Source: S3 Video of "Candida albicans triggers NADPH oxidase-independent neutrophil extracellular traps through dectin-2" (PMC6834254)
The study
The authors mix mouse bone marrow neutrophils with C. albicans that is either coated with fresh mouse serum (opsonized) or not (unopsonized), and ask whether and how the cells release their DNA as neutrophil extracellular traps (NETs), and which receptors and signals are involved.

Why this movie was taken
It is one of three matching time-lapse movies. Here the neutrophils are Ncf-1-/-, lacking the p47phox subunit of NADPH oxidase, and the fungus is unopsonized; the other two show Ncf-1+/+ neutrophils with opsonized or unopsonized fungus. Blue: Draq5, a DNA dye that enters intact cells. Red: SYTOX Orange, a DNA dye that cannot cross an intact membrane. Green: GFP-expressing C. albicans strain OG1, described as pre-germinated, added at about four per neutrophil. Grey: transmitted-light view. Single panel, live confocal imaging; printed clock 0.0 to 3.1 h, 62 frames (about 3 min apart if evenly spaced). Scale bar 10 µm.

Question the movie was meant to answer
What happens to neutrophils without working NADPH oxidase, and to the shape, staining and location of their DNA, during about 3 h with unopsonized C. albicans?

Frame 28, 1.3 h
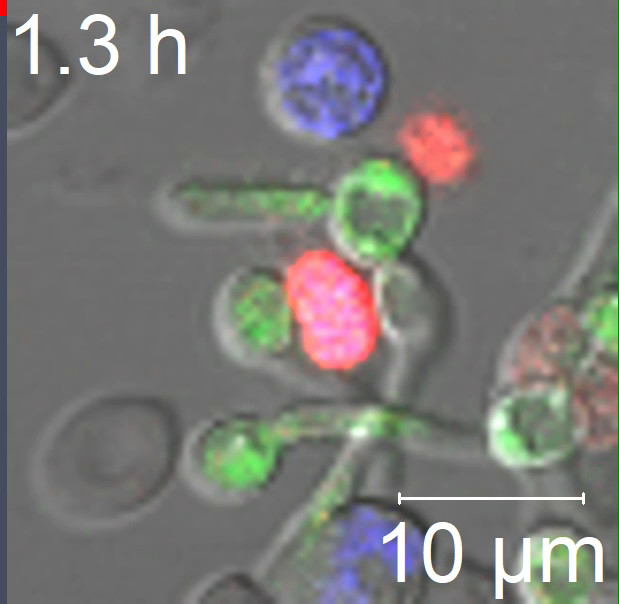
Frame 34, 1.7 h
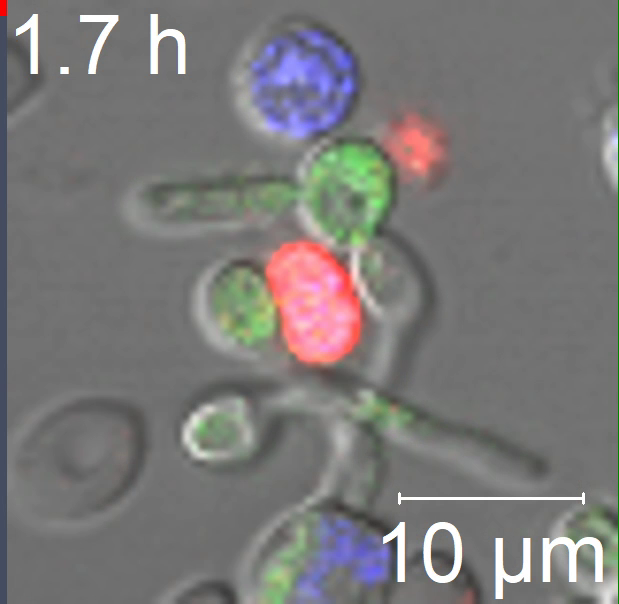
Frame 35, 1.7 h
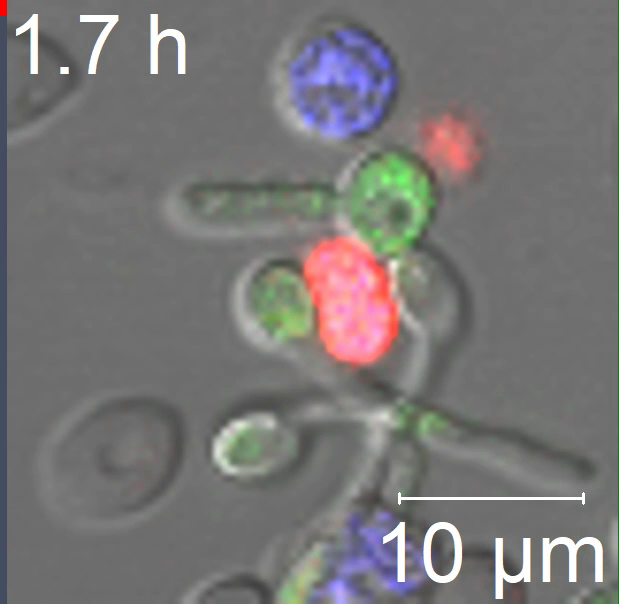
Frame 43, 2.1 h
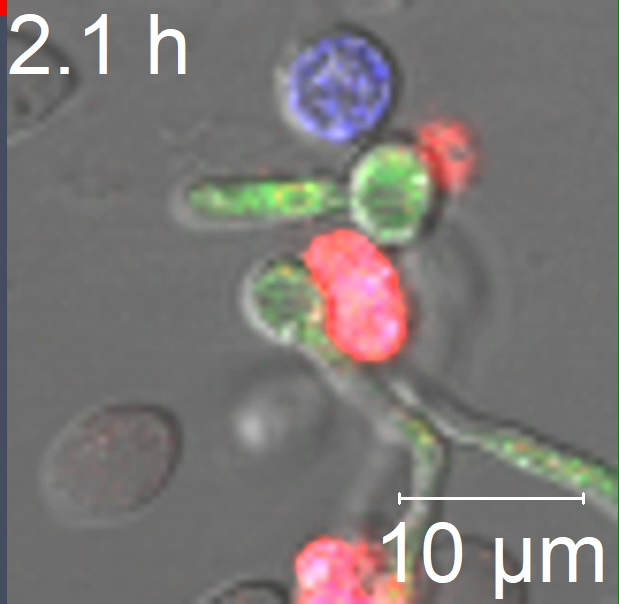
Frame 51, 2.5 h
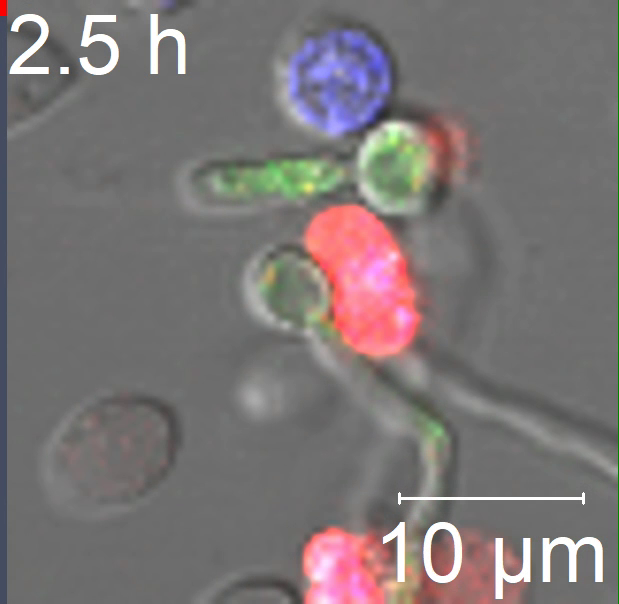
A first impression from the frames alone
Chromatin swelling accelerates after the fungal cage shifts, and fraying is limited to one side. Seen: the nucleus stays compact while surrounded by yeast cells. Between frames 34 and 39 the fungal network tilts, the daughter yeast blurs out of the plane, and the nucleus bends around the abutting yeast. Later notes measured rising area, from about 29 to 52 square micrometres between 2.1 and 3.1 h. Scalloping and faint specks appear on the side the daughter vacated, while the side against the yeast stays smooth. Inference: the fungus may mechanically confine a soft chromatin gel, so release of confinement, not only enzyme activity, could set when and where it spreads. Flattening or tilt could also raise the area in one plane, and the timing may be coincidence.

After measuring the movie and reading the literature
Dead neutrophil's DNA swells around a yeast
In the one burst neutrophil that could be followed, the exposed DNA swelled slowly and then faster and bent around a yeast touching it; nothing shows that movement of the surrounding fungus set off the swelling, and a nucleus without a fungal cage in another movie sped up too.

The decisive tests, volume in z-stacks and moving or removing the fungus, cannot be done on this movie, so why the DNA swells when it does is untested. What follows concerns one nucleus.

A neutrophil lacking NADPH oxidase bursts at about 0.7 h and leaves a compact, dye-positive nucleus among yeasts. Its area rises slowly from about 24 µm² to 29 µm² at frame 43 and then to 52 µm² at frame 62. Measured from the yeast that touches it, the DNA outline is held and indented there and moves out by one to two micrometres on its other sides, apart from the lower-left flank. The first reader's shape claim therefore holds. Fraying on the open side is visible from about frame 51, but measurement supports it only for frames 57-62: one colour index is biased by the green yeast, and another points the opposite way before then.

The timing claim is weaker. Growth had begun before the daughter yeast left the plane at about frames 37-39, and its rate did not change across that movement. The edge facing the vacated space hardly moved until after frame 48. Against my reading, no onset can be dated: fits place it at frame 42, 43 or 47 according to the window used, the earliest with a lower bound of frame 40. A short delay after the shift is therefore not excluded, and a smooth acceleration fits nearly as well.

In the other movies, 2 of 2 measured nuclei also swell late and faster with time. The S1 nucleus has no fungal cage and expands in every direction, so a cage is not required. But S1 is wild type with serum-coated fungus, a hypha crosses the nucleus, and its own membrane may have restrained it. In S2 focus loss blurs the onset.

The likeliest account is swelling at the chromatin's own pace with the yeast as a passive obstacle, about 65%. A change of plane or flattening may add to the area: late values jump and the lower nucleus leaves focus. Whether the DNA pushes the yeasts apart cannot be decided.

The source paper shows this nucleus in Fig 2C without measurement, and its elastase and PAD4 inhibitor figures do not test the effect. Neubert and colleagues already describe passive chromatin swelling limited by a membrane. What remains new is one example of a yeast moulding exposed chromatin after lysis: a modest case of a known kind.

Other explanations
1. Release from fungal confinement sets the timing (about 12%). For: daughter leaves the plane before the fast phase; early-window breaks at frame 42-43, 95% lower bound 40; the mother yeast also blurs at frame 54 before the steepest rise; a viscous gel might lag. Against: unchanged slope across the shift, static vacated edge, swelling elsewhere, S1. Prior contact is unresolved: my gap measure failed at the saturated edge, and a blurred rim remains to about frame 53.
2. Flattening, tilt or focal-plane change inflates area in one plane (about 18%, and may contribute to any other). For: single plane; non-monotonic area at frames 55-61; lower nucleus leaves focus at frame 56 and returns. Against: growth over many frames, with the abutting yeast equally sharp.
3. Swelling DNA pushes the yeasts apart (about 5%, not exclusive of the best reading). For: mother-to-abutting distance 7.8 to 9.3 µm, level correlation 0.94. Against: frame-to-frame correlations between -0.13 and 0.2, three-frame r 0.10; fungal growth or drift would do the same.
4. Threshold or display artefact: unlikely; contours move by up to 2 µm.

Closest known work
Nearest: PMC6138659 (passages opened), Neubert 2018. Same: chromatin swells passively by its material properties, keeps its shape, is held by a barrier (the cell membrane) and expands again when this ruptures. Differs: human cells, PMA, LPS or ionophore, membrane as barrier, swelling before lysis. Left as new: one mouse nucleus whose swelling after dye entry is moulded by a touching yeast.
PMC10418979 (passages opened): nuclear swelling and outward spread, volumes in fixed cells, no fungus.
PMC10626426 (passages opened): Candida and candidalysin structures, area per event at fixed times, no confinement in the passages read.
PMC6046457 and PMC5021349 (openings only): Candida and PAD4; biofilm matrix blocking NETs.
PMC7132277 not in the open collection.

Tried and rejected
Blue nucleus as area control: segmentation unstable, 7-25 µm². Daughter-to-DNA gap: failed at saturated edge. Signal sums as a volume proxy: red about 78% saturated, blue fluctuates. Lagged correlation with yeast separation: none. Red-minus-green speck count as sole proof of fraying: biased by green yeast, and red-minus-blue contradicts it before frame 57. Edge roughness: inconclusive. A dated onset at frames 45-47: withdrawn, as it moves with the fitting window. A check crashed and was redone as a check.

